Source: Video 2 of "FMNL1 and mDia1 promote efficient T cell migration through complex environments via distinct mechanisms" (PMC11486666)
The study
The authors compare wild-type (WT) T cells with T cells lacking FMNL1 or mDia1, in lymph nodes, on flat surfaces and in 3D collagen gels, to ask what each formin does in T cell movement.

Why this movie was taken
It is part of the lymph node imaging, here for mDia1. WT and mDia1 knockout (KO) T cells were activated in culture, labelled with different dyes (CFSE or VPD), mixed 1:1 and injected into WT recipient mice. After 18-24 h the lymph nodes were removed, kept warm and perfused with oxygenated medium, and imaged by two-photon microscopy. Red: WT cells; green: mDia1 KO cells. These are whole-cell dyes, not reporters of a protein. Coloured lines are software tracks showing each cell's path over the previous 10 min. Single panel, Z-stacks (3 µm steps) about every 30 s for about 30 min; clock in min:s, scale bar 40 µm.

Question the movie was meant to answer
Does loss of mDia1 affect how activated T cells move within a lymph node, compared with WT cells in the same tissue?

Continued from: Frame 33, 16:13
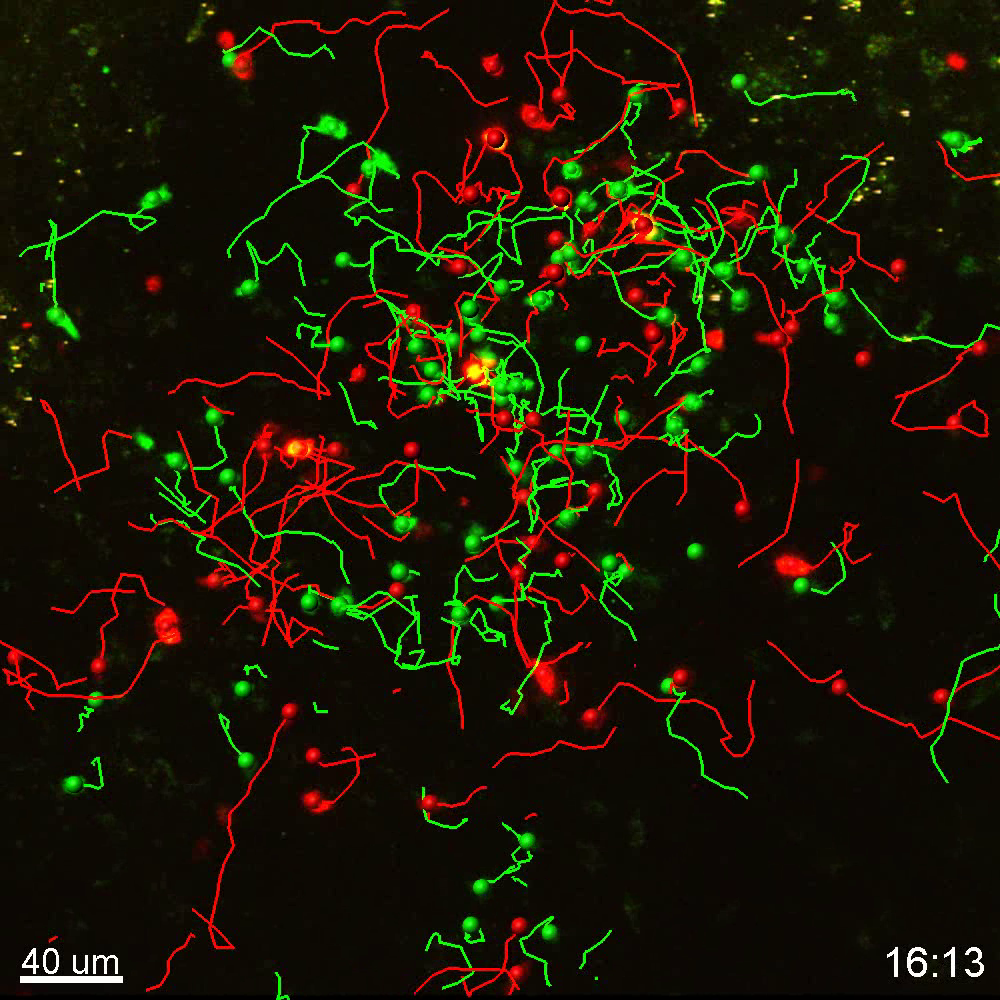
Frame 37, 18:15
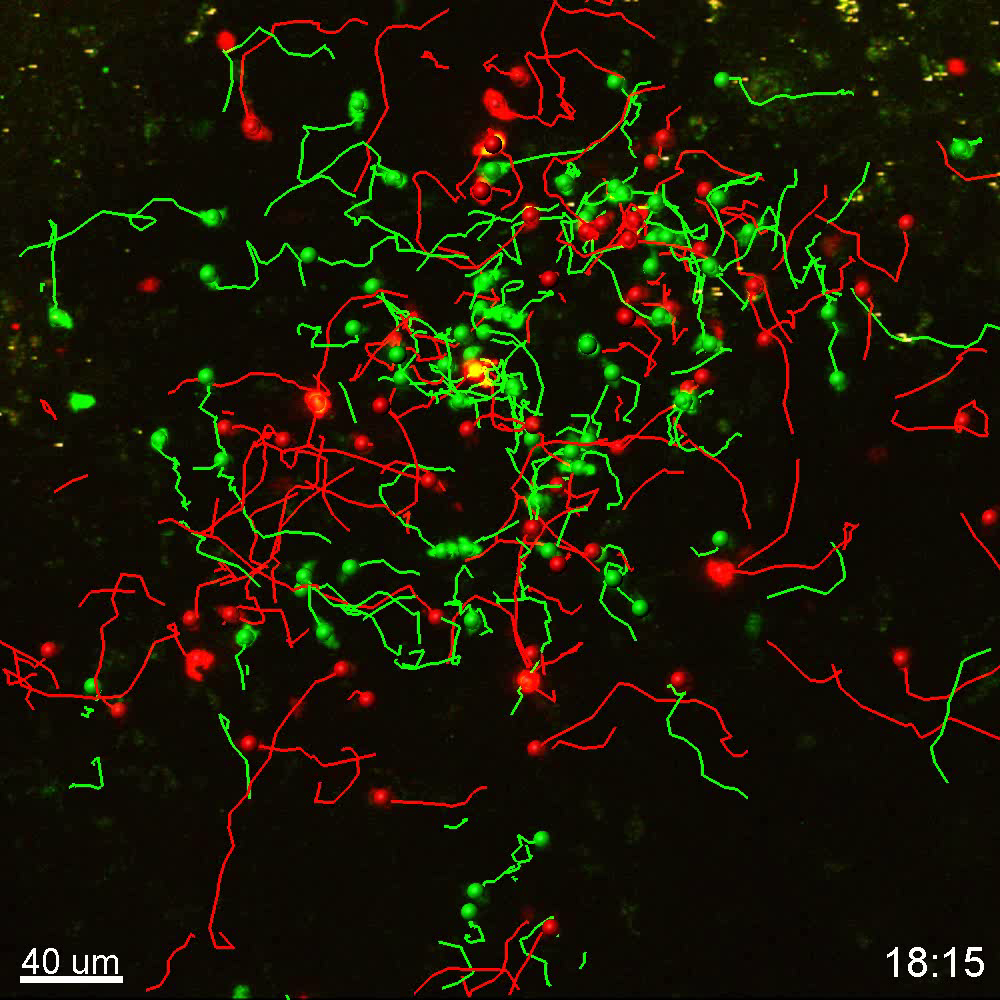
T cells start runs in discrete steps. The double-signal body in the left-hand WT area, tracked as WT, barely moves for a minute, extends a tapered front, then shifts its body about 15 µm toward it over the last minute. This fits protrusion followed by contraction of the rear.

KO cells can still run fast: one in the upper centre covers about 30 µm in two minutes, ending between WT cells, and another at the upper left moves about 24 µm. The KO cell travelling with the large WT cell on the right falls behind, however: the WT cell goes on about 28 µm, while the KO cell gains about 15 µm and its track ends, leaving only a dim KO profile nearby, as if it had dropped out of the imaged depth. Their matched pace was brief.

Below the central body, two KO cells converge into one elongated, beaded profile about 20 µm long, probably touching or overlapping rather than fusing. The genotypes come unusually close in these two minutes, near 5.5 µm/min for WT and 4.8 for KO cells, mainly because WT cells slow. KO cells remain crowded around the central body, yet those elsewhere are no faster, so weaker run maintenance explains more of their lag than local retention does.

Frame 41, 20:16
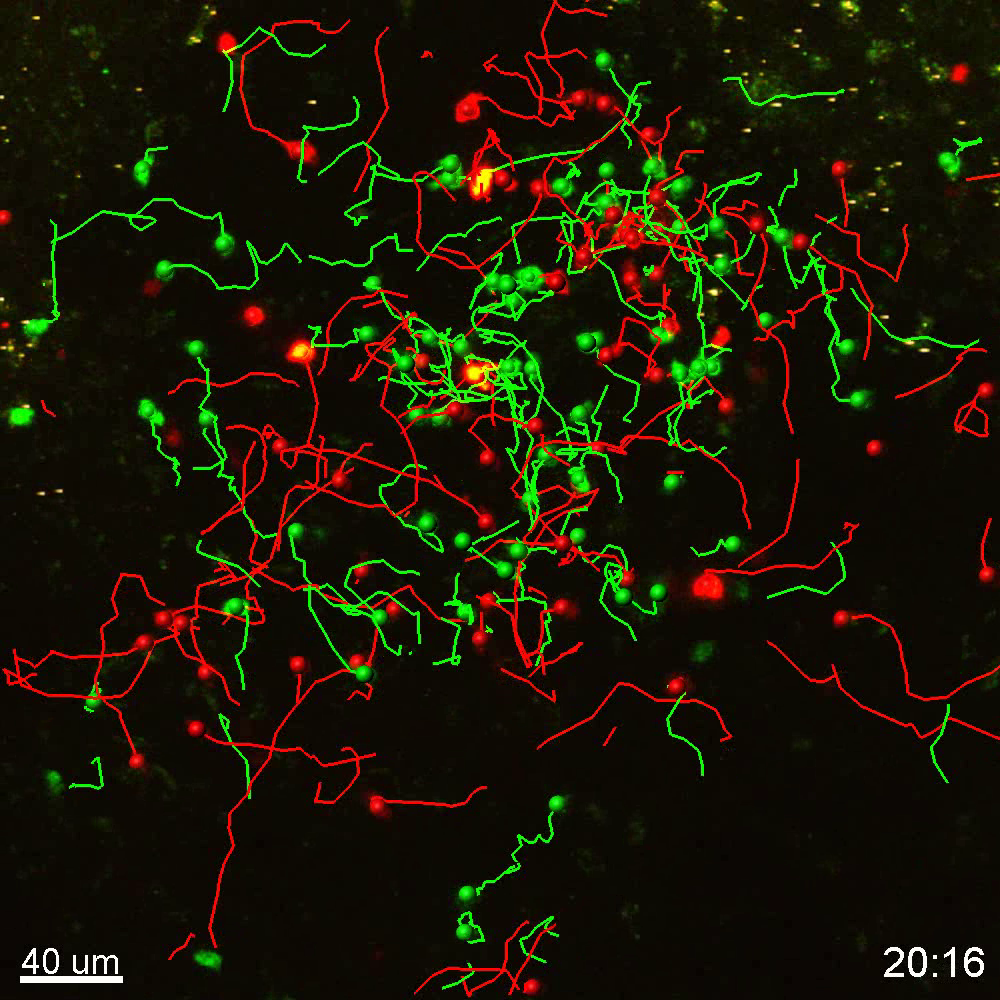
T cells of both genotypes keep making persistent runs, and several mDia1 KO cells now show that the formin is not needed to hold a direction for two minutes. Below the central body, two KO cells each advance about 22 µm toward the lower edge of the group, while a neighbour goes about 19 µm the opposite way. Their divergent courses argue against a shared directional cue or tissue drift.

WT runs still tend to be faster: one below the centre and one at the right each cover about 28 µm. Yet a WT cell at the upper left barely moves, then shifts about 14 µm in the last 30 s as its body stretches, and the large WT cell at the right slows sharply.

The joined KO cells seen previously have separated, supporting contact or overlap rather than fusion. Above the central body, several KO cells briefly bunch, then resolve individually. KO cells remain concentrated around that body, about seven within 25 µm on average so far against three WT cells, but they crawl there almost as fast as KO cells far away, so the body gathers KO cells without accounting for their slower movement.

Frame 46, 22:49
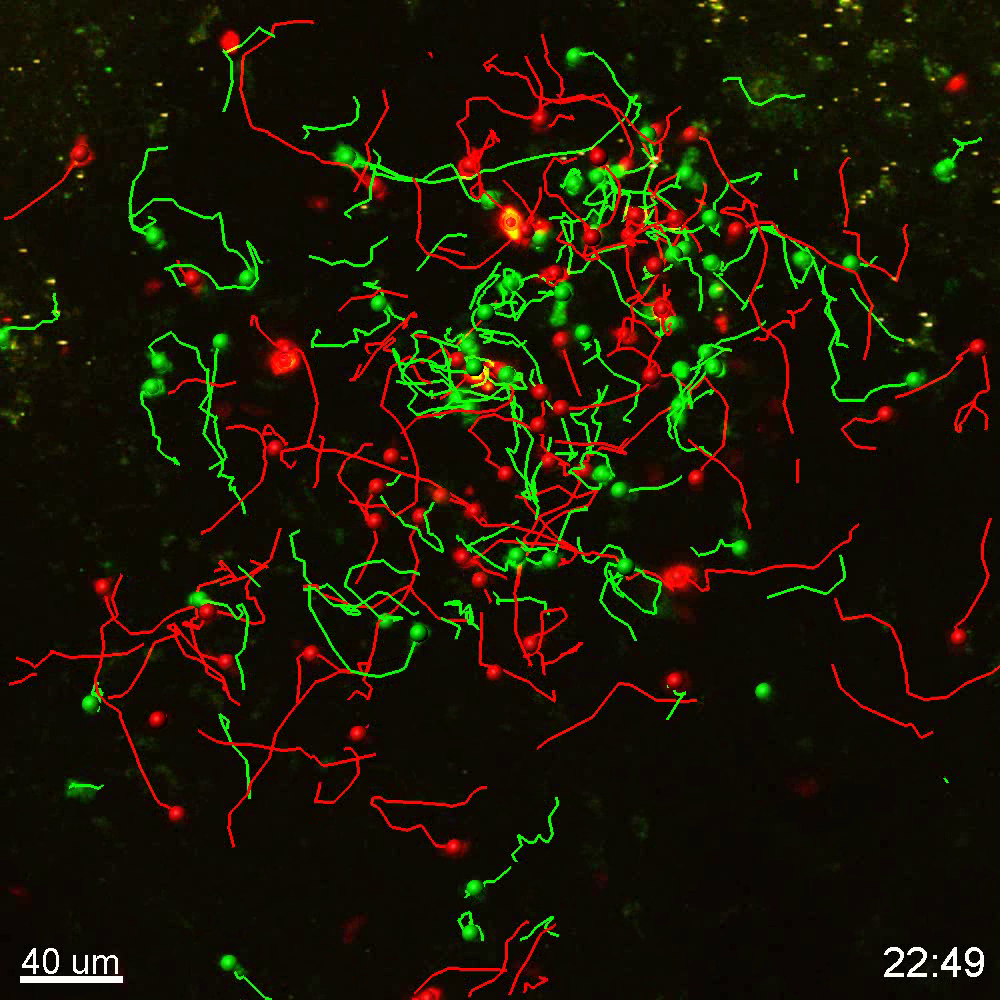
T cells of both genotypes still change between rapid runs, turns and near-arrest, and one mDia1 KO cell now matches the best WT runs. At the upper left it covers about 40 µm, mostly in the last 90 s, and another KO cell in the lower centre continues its curved course for about 27 µm. A WT cell entering at the left edge travels almost straight for about 40 µm, near 15 µm/min. Farther down on that side, one WT cell follows a curved course of about 35 µm while a WT neighbour turns back and runs about 20 µm, so repolarising is not confined to KO cells. Two KO cells near the bottom hardly move, without obvious labelled neighbours, so crowding by labelled cells does not explain every pause.

Several WT cells now occupy the corridor beside the central body, but KO cells still cluster most closely around it.

The left-hand double-signal cell now reads mainly as WT, and a WT neighbour has moved against it; they probably overlap, though fusion or engulfment cannot be excluded. Its mixed signal therefore does not reliably identify cell type.

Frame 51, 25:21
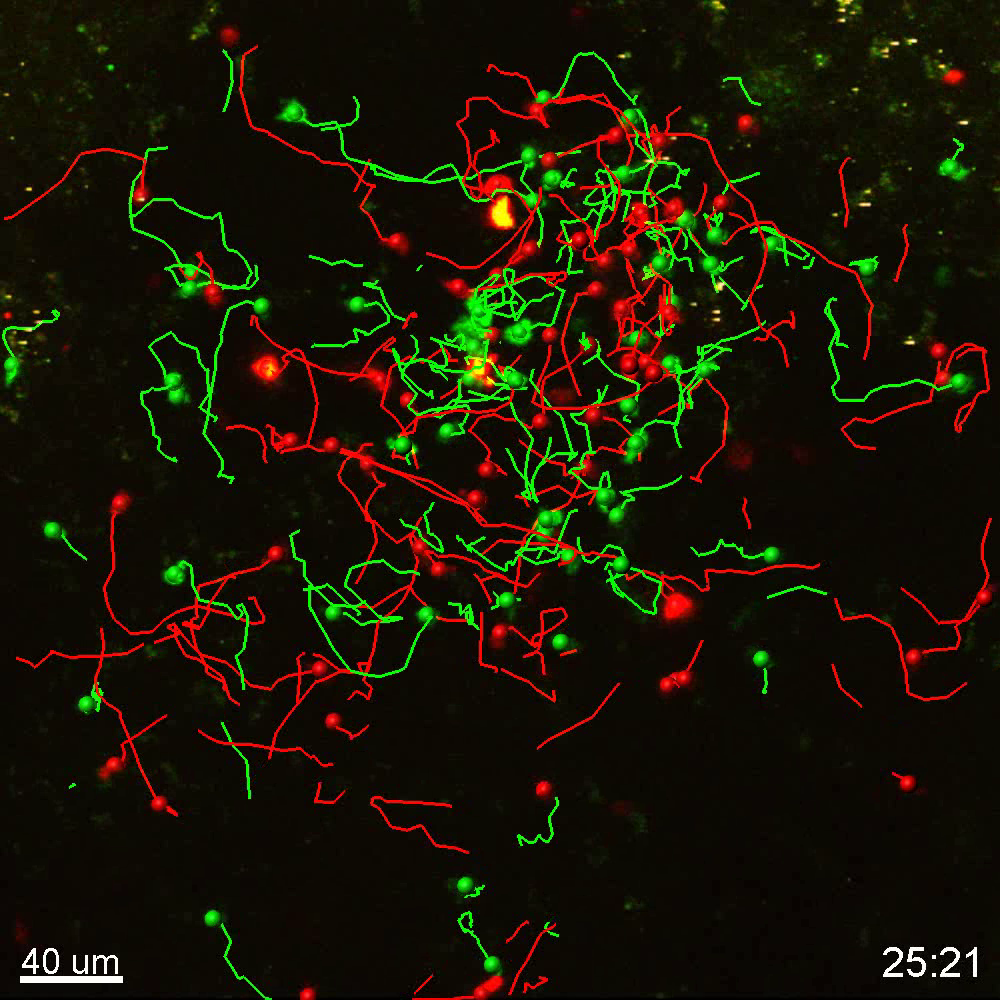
Two WT cells that had been pressed together have let go, so fusion or engulfment, which I left open at the left-hand double-signal body, is now unlikely. Between about 23:50 and 25:20 one peels away and crawls to roughly 40 µm from its partner, which barely shifts; such brief contact fits scanning of neighbours.

In the centre-left, a WT cell appears to run about 45 µm (near 18 µm/min) along almost the same line another WT cell took earlier, but in the opposite direction, passing the place where that earlier cell has stalled. This again suggests an unlabelled stromal fibre that guides cells without setting their direction, with speed set by each cell.

KO cells keep changing state. The upper-left runner adds about 27 µm with an irregular body, whereas the curving lower-centre cell nearly stops. One of the two KO cells resting near the bottom restarts, moving about 15 µm, so its arrest was temporary. KO cells still crowd above and around the central body, but their slower movement also appears among KO cells far from it, so weaker run maintenance is the better general explanation and retention there only a local addition.

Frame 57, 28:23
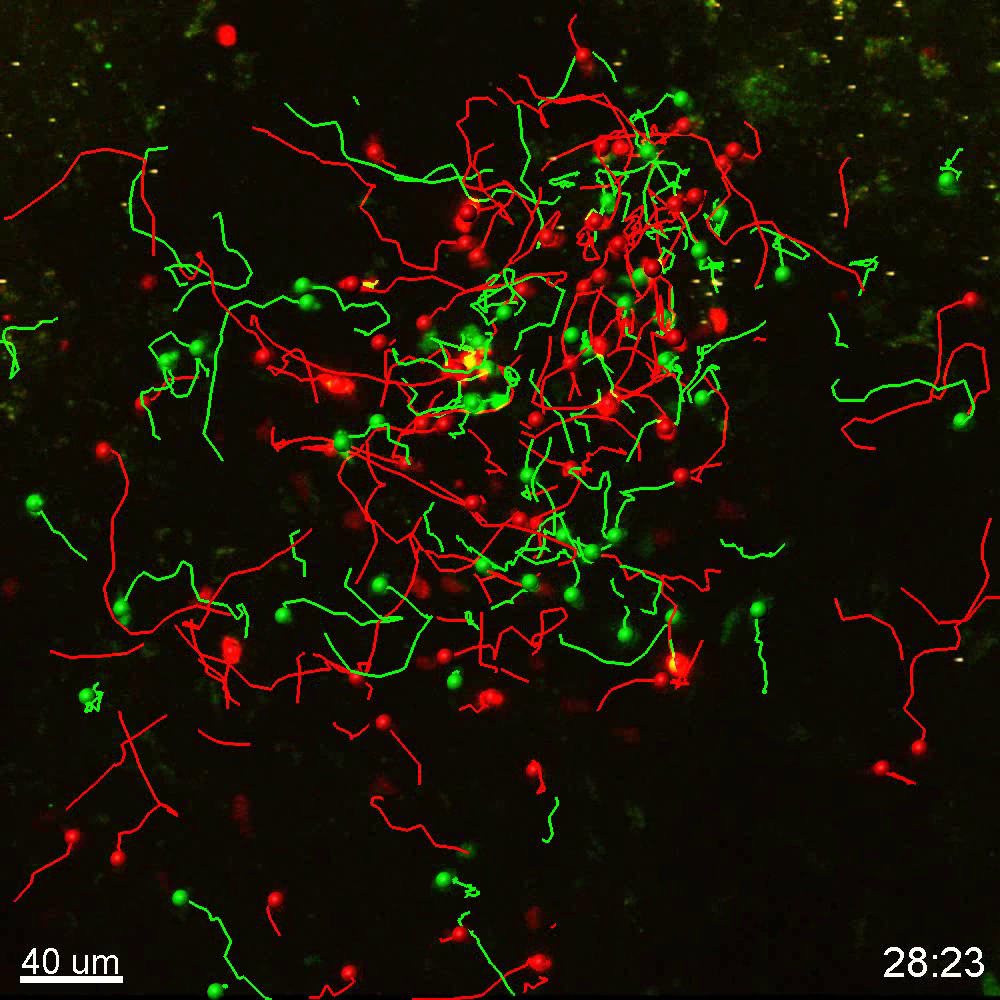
MDia1 KO cells are staying at the central body by moving along it. Two KO cells on its flank come together as one bright patch by about 26:50, then shift some 10 µm to lie underneath by 28:23, probably sliding along a host cell surface. Others leave: the group packed above the body thins out as a bright KO profile there moves off and fades, probably out of the imaged depth. Local dwelling therefore probably explains some looped KO paths. WT cells approach the same body, so any attraction is not specific to KO cells.

Elsewhere, pauses again prove reversible. The large WT cell left of the centre, which barely shifted when its partner left, now travels about 27 µm toward the centre, faster toward the end. A KO cell nearby crawls roughly 23 µm away from the centre, and another at the lower right covers about 20 µm, whereas one at the lower left stays within tight loops.

The uppermost double-signal body persists and keeps crawling, about 13 µm in the last two and a half minutes, although a WT tracking marker now covers most of it; it behaves as a motile cell. New dim WT profiles around it are probably cells entering the imaged depth.

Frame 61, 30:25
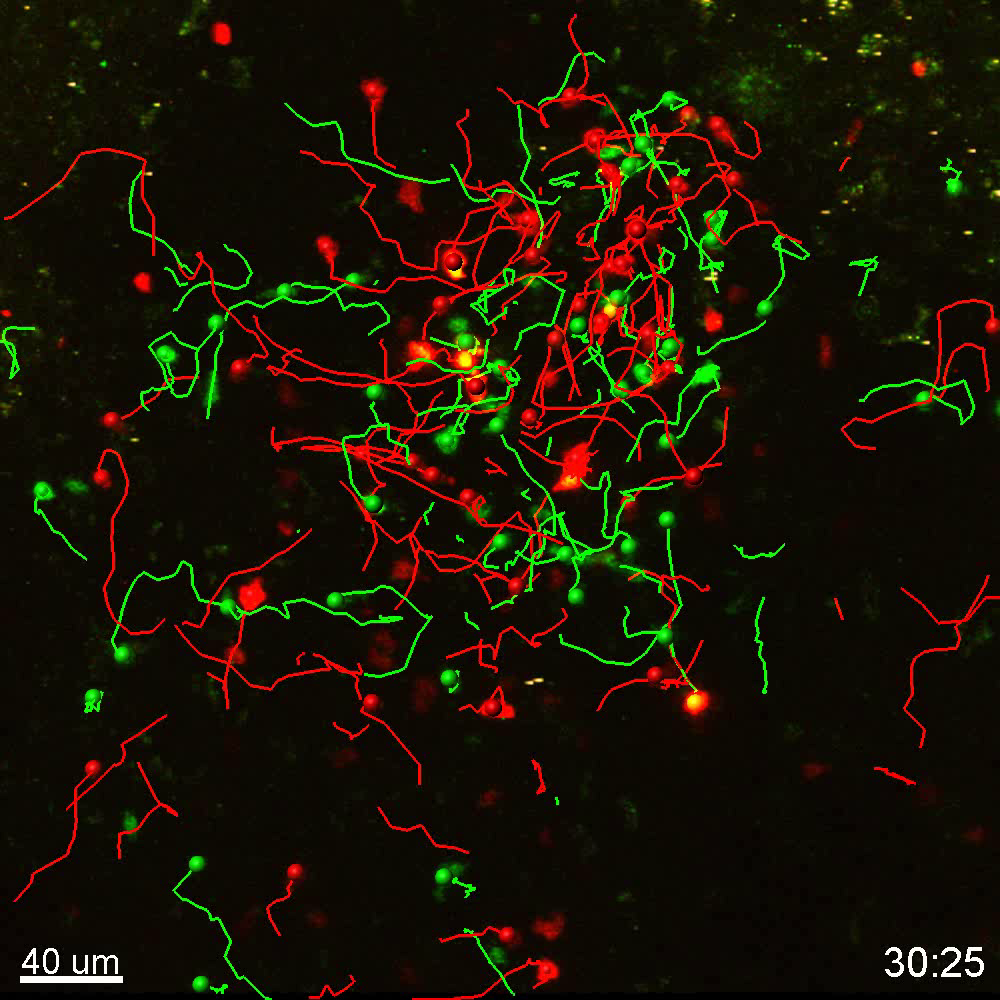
T cells of both genotypes are still switching between running and dwelling, and mDia1 KO cells can leave the central body. The bright KO patch beneath it breaks up, one cell moving about 17 µm away and another about 10 µm, so they had lingered there reversibly. Other KO cells stay close, while the large WT cell reaches the body's flank after about 35 µm, showing again that WT cells also approach it.

In the lower right, a KO cell covers nearly 40 µm on an almost straight course, at about 20 µm/min. Other actin assemblers, perhaps FMNL1 or Arp2/3, evidently sustain fast persistent crawling.

Two large WT cells below and right of the centre converge, each travelling about 20 µm, and end touching or overlapping.

Overall, losing mDia1 spares motility, speed bursts and repolarisation but makes runs rarer. Tracked KO cells average about 4.7 µm/min in the image plane against 6.7 for WT cells, are nearly still in 44% of half-minute steps against 29%, and move more than 20 µm in two minutes about a quarter as often. Cells more than 60 µm from the central body differ just as much, so a defect in the KO cells themselves fits better than local retention, within this single field.

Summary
Activated T cells crawl individually through the lymph node in alternating runs and pauses. Other work attributes this to actin assembly at the front coupled to myosin-driven rear contraction (PMC4865483); neither is labelled here. Both genotypes are present and intermingled at 0:00, and by 2:01 both are migrating along divergent paths, which rules out tissue drift as the main cause.

WT cells give the most frequent fast runs (over 20 µm/min near 3:32, almost straight near 14:11). mDia1 KO cells can run too: one reverses and retraces about 35 µm by 6:05, two run near 13 µm/min by 12:10, and others cover about 40 µm before 22:49 and 30:25. KO cells often keep elongated bodies, so polarity and repolarisation survive.

KO cells nevertheless pause more. Over the movie, tracked KO cells average about 4.7 µm/min in the image plane against 6.7 for WT cells, and are nearly still (under 3 µm/min) in 44% of half-minute steps against 29%. The gap is present in every interval, narrowest near 18:15. Neither population slows progressively or arrests.

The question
Within this field, yes: KO cells move less than WT cells in the same tissue. mDia1 is not required for activated T cells to crawl, run fast, turn or restart: KO cells do all of these (6:05, 12:10, 22:49, 30:25). What falls is how often they do it. Displacements above 20 µm in two minutes are about a quarter as frequent in KO cells (2% against 9% of two-minute windows), and moving KO cells turn by more than 90° more often (22% against 13% of steps). Dwelling at the central body does not explain this, because KO cells more than 60 µm away are equally slow (4.7 against 6.8 µm/min). A defect in the KO cells themselves, with fewer or shorter runs, is therefore the best reading. It agrees with naive mDia1-deficient T cells in nodes, which had median speeds of 5.2 against 6.8 µm/min and turned more often (PMC3832380). That study also linked mDia1 loss to poor microtubule polarisation and LFA-1-dependent adhesion, so actin assembly at the front need not be the only step affected. The genotypes overlap widely, tracks break or leave the imaged depth, and this is one field: full 3D tracks pooled across nodes, with dyes swapped, are still needed.

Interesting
1. KO cells dwell around a fixed, double-signal body with short projections, which WT cells also approach. It may be a dendritic cell or macrophage that retains T cells. The gathering is clear (about seven KO cells within 25 µm on average, against three WT), but similar KO excesses occur at other places in this field, and KO cells there are about as fast as those elsewhere. Identity and any KO preference are uncertain. Test with CD11c or macrophage reporters, comparing contact times.

2. Cells share narrow routes in opposite directions: two KO cells pass in one corridor alongside WT paths (6:05), and a WT cell runs back along the line another WT cell had taken (25:21). Stromal fibres probably guide the path without setting direction or speed. I am moderately confident; chance overlap is possible in crowded tissue. Test with labelled fibroblastic reticular cells and randomised tracks.

3. T cells meet, overlap and separate within minutes (two KO cells by 12:10, two WT cells by 25:21). This could reflect brief adhesion or signalling, or mere crowding. Separation is clear, function speculative; projection may mimic contact. Test with faster, finer 3D imaging, calcium reporters and LFA-1 blockade.

